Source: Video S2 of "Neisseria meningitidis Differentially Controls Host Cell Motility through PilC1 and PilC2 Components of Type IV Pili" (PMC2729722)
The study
The authors compare two variants of a protein associated with type IV pili, PilC1 and PilC2, in the bacterium Neisseria meningitidis, using strains that make only one of them, and film how the bacteria interact with cultured human epithelial cells.

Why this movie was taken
It is the PilC2 half of a pair. Unlabelled ME180 cells (human cervix carcinoma line) are filmed with strain NmPilC2ind, which lacks PilC1 and carries pilC2 under an IPTG-inducible promoter, with virtually no PilC made without IPTG. Cells are filmed before infection, after bacteria are added without IPTG (50 bacteria per cell), and after 1 mM IPTG is added, about 2 h into the infection according to the methods. Single greyscale transmitted-light view, no fluorescent marker, 40x objective, one image every 30 s; some time may be cut from the file. Printed labels name the phase with a time in minutes (first frame 'before infection (30min)', last frame 'IPTG added (60min)'); these appear to be phase lengths, not a running clock. No scale bar is visible.

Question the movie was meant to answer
How do the bacteria and the human cells behave, relative to each other and in their movement, in each phase?

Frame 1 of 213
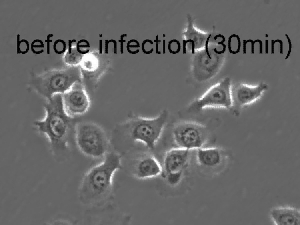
The human side of this system is a sparse culture of ME180 epithelial cells, alive, spread and still uninfected. Most lie flat enough to show nuclei with dark nucleoli. Several push out thin, broad lamellae, while others have concave edges strung between pointed corners, the shape expected when actomyosin pulls against a few adhesion sites. Small groups touch, but there is no closed sheet, so the cells have room to crawl; a single frame cannot show whether they do. One rounded, strongly refractile cell in the upper cluster has largely let go of the substrate, perhaps for mitosis, though a dying cell could look the same.

The other partner, *Neisseria meningitidis*, is not yet present, and the open ground between cells is clear of them. From other work, meningococci use type IV pili to attach, clump and crawl: fibres extend, grip and are pulled back by the PilT motor. PilC proteins are thought to help keep pili extended against that retraction, and PilC variants differ in how they support adhesion. This strain makes almost no PilC until IPTG switches on pilC2, so the experiment asks what PilC2 alone changes in bacterial attachment and movement, and whether the human cells respond. This phase supplies their baseline behaviour.

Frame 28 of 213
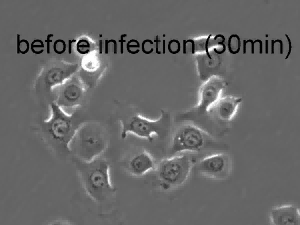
Without any bacteria, the ME180 cells are already restless: they protrude, pull in and change neighbours, so crawling and reshaping belong to the baseline. The clearest movers are the upper-right pair. The outer cell draws in its pointed far end and moves inward by more than a nuclear width, while the triangular cell narrows and extends toward the cell above. By the end the two are pressed together and the triangular cell reaches that upper neighbour. This probably reflects actin-driven protrusion with myosin pulling in the rear as adhesions release.

Elsewhere the lower cells rearrange contacts. One broadens and loses much of its dark tail, while its neighbour pulls away from the cell above and keeps a thin, rounded lamella. The central cell becomes more deeply concave, and the flat cell to its left spreads wider, so contraction and spreading are not synchronised.

The rounded cell stays round and undivided, so mitosis versus death remains open. The cell touching it shifts outward and gains a bright, curved rim, so it too seems to be rounding up, although the printed label hides part of it.

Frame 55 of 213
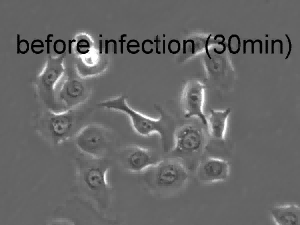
The uninfected ME180 cells keep crawling, and their contacts prove temporary: the upper-right pair that had pressed together now comes apart. The triangular cell loses touch with its upper neighbour and shifts inward by about a nuclear width behind a smooth lamella. Its broad lower foot narrows to a dark tail, almost its last link to the outer cell, which moves down the other way. Opposed protrusion and rear retraction explain this; contact inhibition of locomotion is possible, but one separation cannot show it.

The central cell steadily stretches a long process toward the left group while its opposite lamella also extends. Its nucleus hardly moves, so its two ends are probably pulling against each other, giving elongation without net travel. The granular cell beside it rounds its outline as its pointed extensions withdraw.

The refractile cell is still undivided. With no bacteria visible, none of this motility or separation can later be credited to infection by itself.

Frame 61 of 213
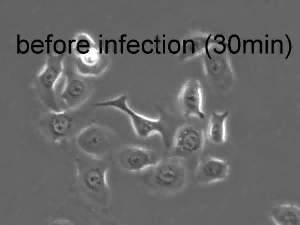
The triangular cell now breaks its last visible link with the outer cell, completing the separation that was under way. Its dark tail shortens over roughly two minutes, thickens into a stub and then stalls, still below the cell body, while a clear gap opens between the cells. The gradual shortening fits adhesions releasing one after another as myosin contraction pulls the rear in, although neither is visible here. A tether snapping under tension would be expected to recoil faster. The cell body also narrows, and the outer cell draws slightly farther away, so both cells probably contribute to the parting.

Elsewhere change is modest: the central cell's long process creeps a little farther toward the left group while its nucleus stays put, and its neighbours keep adjusting their margins. The refractile cell remains round and undivided.

At one image every 30 s, this is about 30 minutes of baseline, still without visible bacteria. Retraction and loss of cell contact are therefore normal in this culture.

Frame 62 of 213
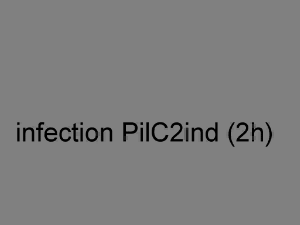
The culture now passes from baseline to infection, but this frame is only a title card, so neither ME180 cells nor bacteria can be followed and no response can be claimed. It marks the addition of NmPilC2ind without IPTG, at 50 bacteria per human cell, for a stated 2 h.

This phase tests the bacteria with virtually no PilC. From other work, PilT retraction then goes largely unopposed and few pili stay extended, so the bacteria should mostly fail to grip cells or clump, and drift or settle instead. Any adhesion seen next would point to leaky pilC2 expression or to pilus-independent binding.

Two hours at one image every 30 s would need about 240 frames, and only 151 remain for this phase and the next, so time must be missing. The epithelial cells crawl enough that altered positions after the card need not mean a reaction to bacteria.

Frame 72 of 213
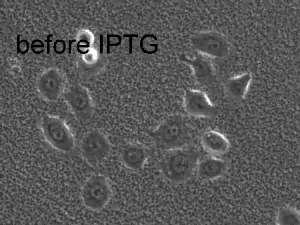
*N. meningitidis* now forms a fine, even grain over ground that was clear before infection, after multiplying or settling during the unseen stretch. It shows no large clumps, as expected with virtually no PilC: few extended pili would leave little to bind one bacterium to another. The ME180 cells stand out as smoother islands with nuclei and nucleoli still readable, so the bacteria are not visibly piling onto them. They probably lie on or near the substrate around the cells, although sparse bacteria on a cell could be lost in its contrast. One small granular body near the left group could be debris or a loose clump.

The human cells remain attached. Many look compact and oval, while a few keep sharp, concave edges under tension. Their rearrangement cannot be assigned to infection, because they crawled before it and individual cells cannot be followed across the cut.

Two refractile bodies touch in the upper cluster. They sit where the rounded cell and its rounding neighbour sat before infection, so they are probably those same two cells and not new daughters. A cell that stays round and undivided across the unseen stretch is more likely detaching or dying than dividing. One frame cannot show whether bacteria or cells are moving.

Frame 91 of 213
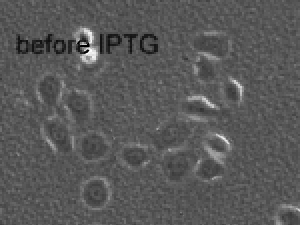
The ME180 cells keep contracting and crawling among the bacteria, and several trade pointed outlines for rounder ones. The outer triangular cell loses its sharp corners in steps and narrows into a small, bright-edged oval, which fits adhesions releasing as actomyosin pulls the margin inward. The cell above it keeps its side process, so retraction is not general. The diamond-shaped cell instead thins into a spindle and shifts toward the cells below, and on the opposite side of the field the upper cell extends down toward its lower neighbour. Such retraction and contact-making occurred before infection, so it needs no bacterial cause.

*N. meningitidis* still forms no large clumps on the cells or between them, consistent with scarce PilC. In the sharpest frames the grain keeps no fixed pattern while the cells do, so most bacteria are probably loosely held and shifting; its apparent fading is mostly video compression. The small granular body near the left group drifts past it by about a cell diameter, so it is not anchored, whether debris or a loose clump.

The paired refractile bodies neither spread nor separate over roughly 10 minutes, in keeping with two detached or dying cells.

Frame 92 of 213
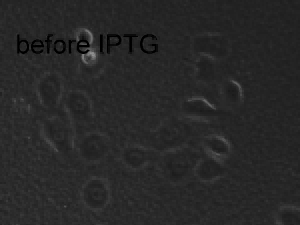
The ME180 cells do not visibly change over this step. Each keeps its place, outline and contacts, including the spindle-shaped cell and the compact oval cell below it, so little time can have been cut here. The sudden darkening affects cells and empty ground alike, so it is a change in lighting or exposure and not a cell response. The label still reads before IPTG, so pilC2 should remain essentially off.

Less glare shows that the paired refractile bodies differ: the upper is a smooth-edged ring and the lower has a mottled interior. That fits two separate rounded cells, and the lower one's interior slightly favours a damaged or dying cell, without settling it.

The bacterial grain cannot be judged in this dim image, because similar noise runs across cells and ground. The bright specks beside the left group are the small granular body that has been drifting past it, still unattached to any cell. No large clump is visible.

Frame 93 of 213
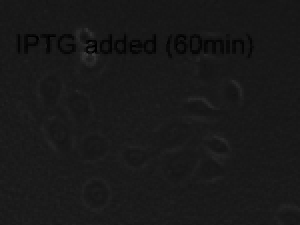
The bacteria have now been given the IPTG that should switch on pilC2, but neither partner visibly responds yet. Inside each bacterium, IPTG must lift repression, and PilC2 must then be transcribed, translated and exported before it can help keep pili extended against PilT. That probably takes minutes or more, so this frame is best read as the starting state for induction.

The ME180 cells keep nearly the same positions and neighbours. The oval cell and the one below it still touch, although the lower cell's outline looks somewhat more triangular. Little time therefore seems to separate these frames, and individual cells can be followed across the addition.

No large bacterial clump is visible on the cells or between them. The drifting granular body beside the left group is reduced to a faint smear, because it has moved, loosened or simply been lost in the dimmer image. Any clumping, attachment or change in crawling that appears later can be judged against this state.

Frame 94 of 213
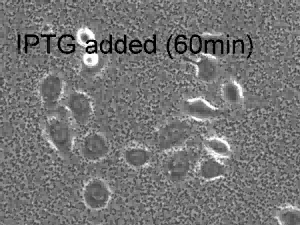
The ME180 cells barely change across this step. The spindle cell, the touching oval and triangular cells and the left group keep their positions and neighbours, so IPTG has produced no visible host response. A thin process joining two of the lower cells is now hard to see, but the changed contrast could hide it.

The bacteria become easier to judge. A dense, fine grain covers the open ground but largely stops at the cell margins, leaving the cell bodies smoother. This is the same lawn of *N. meningitidis* seen before IPTG, on or near the substrate around the cells. Its sudden return reflects restored exposure, because neither growth nor PilC2 production could spread bacteria this widely in one step.

The even scatter, without clumps or enrichment on cells, fits bacteria still nearly lacking PilC2 and so probably short of extended pili to bind each other. A single grainy frame cannot show whether they crawl.

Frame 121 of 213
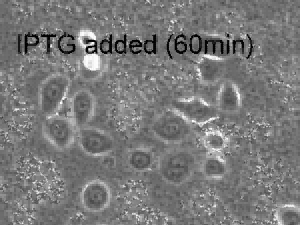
*N. meningitidis* now begins to gather. The scatter stays fairly even for about ten minutes after IPTG appears, then over the last few minutes resolves into loose, speckled patches with smoother ground between them. Compression may sharpen the pattern, but the patches recur in the same places and grow, which favours bacteria over noise. Growth could not redistribute bacteria this fast, so they probably move and capture one another. The delay fits PilC2 being made and exported, letting pili stay extended long enough to bind neighbours, with PilT retraction then drawing them together.

Most patches lie on open ground. Specks also collect along the margin of the small oval cell, but most ME180 cells remain smooth, so clumping so far outpaces visible adhesion to cells.

That oval cell is also the one that changes fastest: about ten minutes after IPTG it rounds within two to three minutes into a small bright-rimmed ring and loses its broad contact below. Specks appear at its edge at nearly the same time, so the movie cannot say whether bacteria provoke the rounding or a retracting cell offers them a place to gather. The spindle cell widens against its neighbour and the left group draws closer, both like baseline behaviour.

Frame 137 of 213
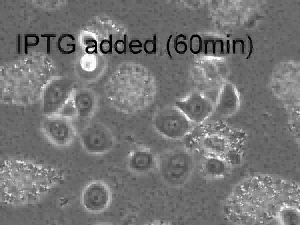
*N. meningitidis* now condenses from loose patches into large, rounded aggregates, thinning out the ground between them within about 8 minutes and leaving mainly single dark specks. Bacteria leave the gaps as the patches gain sharp borders, so recruitment, not growth, drives this. Adjacent patches below the small oval cell merge into one broad mass, and others shift toward the field's edges. Such fusion and rounding fit pili, now kept extended by PilC2, binding neighbours and PilT repeatedly pulling them together. In other work, meningococci form such aggregates through type IV pili without any host cell (PMC2642725), and modelled neisserial colonies merge by a bridge that pili pull closed, somewhat like liquid droplets (PMC8132470).

Bacteria also reach ME180 cells: the few specks beside the oval cell become a thick collar that partly obscures it, and granular material covers part of the cell at the upper right. Contact is evident, but firm attachment is not proven. Many cells stay smooth, so contact probably depends on where aggregates form.

The ME180 cells barely travel while the bacteria reorganise. The spindle cell broadens into a four-cornered shape and its outer neighbour extends downward, both within baseline behaviour.

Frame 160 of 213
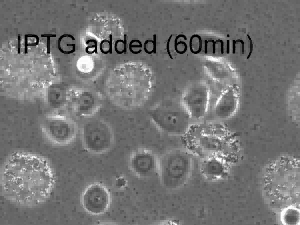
*N. meningitidis* aggregates now behave more like cohesive droplets: the tapered one at lower left pulls in its tail and becomes nearly circular, mostly within the first six minutes, while the lower-right one contracts and shifts. PilC2-supported pili probably keep binding neighbours while PilT retraction minimises the exposed edge. One sharper frame shows many single or paired bacteria still on the open ground, so capture is far from complete.

Where bacteria meet ME180 cells, they have not rounded up so far. The mass around the small oval cell keeps an irregular, cell-fitting outline and extends around the cell below, so adhesion probably competes with bacterial cohesion. Short dark streaks at its outer edge could be bacteria on thin host processes. In the left group, granular bacteria fill the gap between two cells, and the upper-left aggregate overlaps one of them.

The ME180 cells still remodel locally: the four-cornered cell loses its sharp side point and narrows, while the flat cell beside it becomes pointed. At the lower-right corner, an ME180 cell touching the aggregate rounds into a dark sphere with a bright rim. Entry into mitosis would explain this; detachment or injury could look the same at first.

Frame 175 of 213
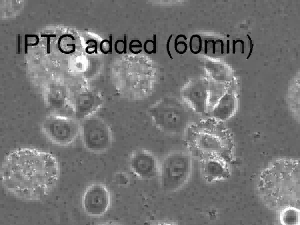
The large upper-left aggregate of *N. meningitidis* now fuses with the smaller one above the refractile pair. For about five minutes it only shifts at its border, then within two to three minutes it bridges to its neighbour and to bacteria between two left-group cells; the smaller aggregate is absorbed within about a minute of contact. The mass moves inward by about a cell diameter, partly covering those cells and the refractile one. This fits PilC2-supported pili making a few links that PilT retraction then pulls tight, so the first contact probably limits the pace. The ME180 cells hardly shift as the mass moves onto them, suggesting their substrate anchorage resists the load; attachment beneath is hidden.

The mass around the small oval cell now draws in its outer edge and becomes rounder and more compact, yet it still follows the cells, so cohesion and contact with the host both shape it. Isolated aggregates remain round, while small new clumps appear on open ground, showing that capture continues.

Two lower left-group cells come into contact, within baseline motility. The rounded cell at the corner stays round and attached in place.

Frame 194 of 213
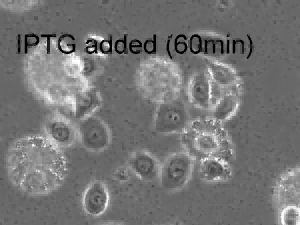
The rounded *N. meningitidis* aggregates now travel as whole bodies and reach the margins of ME180 cells. The one above the flat, pointed cell moves nearly a cell diameter over about eight minutes, staying round, then touches that cell's upper edge. The lower-left aggregate reaches the left group, while the upper-left mass spreads down over one of its cells and gains a smoother border. PilC2-supported pili probably hold each aggregate together while others grip substrate or host cells and retract. The lower-right aggregate moves away, so the motion is neither uniform flow nor attraction to every cell; local currents remain possible.

The mass on the small oval cell stays put, so contact probably anchors it, although attachment is still hidden beneath it.

The rounded cell in the corner now looks mitotic: a dark bar, probably condensed chromosomes, lies across it and by the end is replaced by two parallel bars, as at the start of chromosome separation. It does so while touching a bacterial aggregate, so infection has not blocked entry into division in this cell.

The pointed cell loses its side point before the aggregate arrives, and the former four-cornered cell at its upper right rounds its corner without a large aggregate on it. Both fit baseline retraction. Other host nuclei barely move, so over these minutes the bacteria do most of the travelling.

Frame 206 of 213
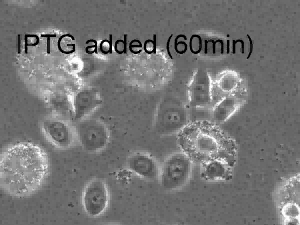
The *N. meningitidis* aggregates that had reached ME180 cells now leave again, so that contact was probably weak or mere overlap. The lower-left aggregate parts from the left group within about a minute and keeps moving outward, and the one above the pointed cell withdraws more slowly. The upper-left mass also retreats, uncovering part of a cell. Host cells stay in place, and the lower-right aggregate and the small clump beside the lower cells hardly shift, so one current across the field explains this poorly; a local current or pili pulling on other partners could. The mass around the small oval cell stays, strengthening the case for anchorage there. The small clump beside the lower cells gathers more bacteria.

The corner ME180 cell completes division: its two dark bars move apart within the first two to three minutes, the waist between them narrows, and two round bodies lie side by side by the end. Anaphase and cleavage therefore proceed next to a bacterial aggregate, so this host cell is alive and its division machinery works.

In the upper-right group, one flat ME180 cell rounds into a refractile ring over roughly two to three minutes, and its two neighbours become angular. Actomyosin contraction and adhesion loss fit; mitotic entry, injury or nearby granular bacteria could be involved, but one cell cannot decide.

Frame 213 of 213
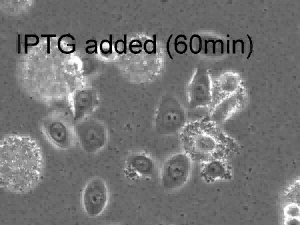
*N. meningitidis* clumps now engage ME180 cells more closely. The small clump beside the lower cells tightens within about 30 s and sits at the cell's pointed end. Only in the last step does it open out along that cell's margin, probably because pilus contacts with the host begin to compete with those holding the clump together. The mass on the small oval cell likewise exchanges its smooth edge for a ragged, cell-hugging one.

Granular bacteria also cover more of the upper-right pair, and the rounded cell there loses its clear refractile rim. Bacterial cover or partial respreading could explain this, so mitosis looks less likely but is not excluded. The corner cell, by contrast, has plainly divided: its two daughters remain round and side by side.

Of the large aggregates at the left, the two outer ones draw closer to the upper-left mass, which itself hardly moves. Different approach directions argue against a single current; long-range pilus links are possible but unseen.

Host nuclei stay nearly still. Across the movie, induced PilC2 therefore coincides with bacterial clumping, travel and patchy contact, while the epithelial cells mostly continue baseline-like reshaping and one of them divides.

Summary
Type IV pili let *N. meningitidis* grip cells and one another, and PilC is thought to keep them extended against PilT retraction. During about 30 min of baseline (frames 1-61), ME180 cells crawled, stretched and broke contacts without bacteria. After a cut within the 2 h infection, the bacteria, still nearly lacking PilC, lay as a dense, even, shifting lawn between the cells without large clumps (frames 72-92).

With IPTG (frame 93 on), they stayed scattered for about 10 min and formed loose patches by 14 min (frame 121). By 22 min these had condensed into large aggregates and a collar around one ME180 cell (frame 137). This delay fits PilC2 synthesis and export, and the speed points to bacteria capturing each other rather than growth. By about 34 min isolated aggregates were round (frame 160). Single bacteria on open ground thinned by about a third between frames 145 and 193. Later aggregates fused, drifted onto cells and off again, while the collar persisted to 60 min and new contacts formed. Host cells kept reshaping but travelled little, and one completed division beside an aggregate (frames 180-206).

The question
The movie answers partly. Its clearest result is bacterial: no large clumps without IPTG (frames 72-92), then clumping, whole-aggregate travel and patchy contact with ME180 cells (frames 121-213). Persistent cover on the small oval cell and its lower neighbour supports adhesion, but bonds and pili are invisible, and some contacts were temporary (frames 194-206).

Host cells kept reshaping in every visible phase. Their nuclei typically moved about two-thirds of a nuclear width in 30 min of baseline, with two cells moving about two widths, but only about a third in the last 27 min. Bacteria-free cells slowed as well, so PilC2 contact need not be the cause. The companion PilC1 movie looks different: bacteria clump sooner (about 7 min after IPTG), coat most host cells, and those coated cells become almost motionless, keeping nearly the same outline over 10 min, whereas the central and upper-right cells here still change clearly. One field each, with unequal image contrast, supports a difference between the variants but does not measure it.

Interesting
1. Aggregates round up and fuse on open ground but spread irregularly along some ME180 cells (frames 160-213). Bacterial cohesion may compete with host adhesion, as when a droplet wets a surface. The shapes are clear, the mechanism moderately likely. Fusion and spreading could be timed in *pilT* mutants and with graded IPTG.

2. Coverage is patchy: the oval cell and its lower neighbour carry bacteria while an adjoining cell stays largely clear (frame 213). The oval cell had just rounded up as the first specks reached it (frames 110-115). Chance landing could explain this, or cells may differ in pilus receptors, shape or surface state. The pattern is clear, the cause unknown. Receptor staining, repeated infections and single-cell tracking could separate these.

3. Many ME180 cells had exchanged angular outlines and broad lamellae for compact ovals before IPTG (frames 1, 72 and 93), yet a cell could still round, separate its chromosomes and divide next to bacteria (frames 145-213). Secreted bacterial products, pilus-independent contact, medium change or prolonged imaging could cause the compaction. I am fairly sure of the change and of the division, not of a link to infection. Mock infection, conditioned medium and killed bacteria, with F-actin and adhesion staining, would test it.

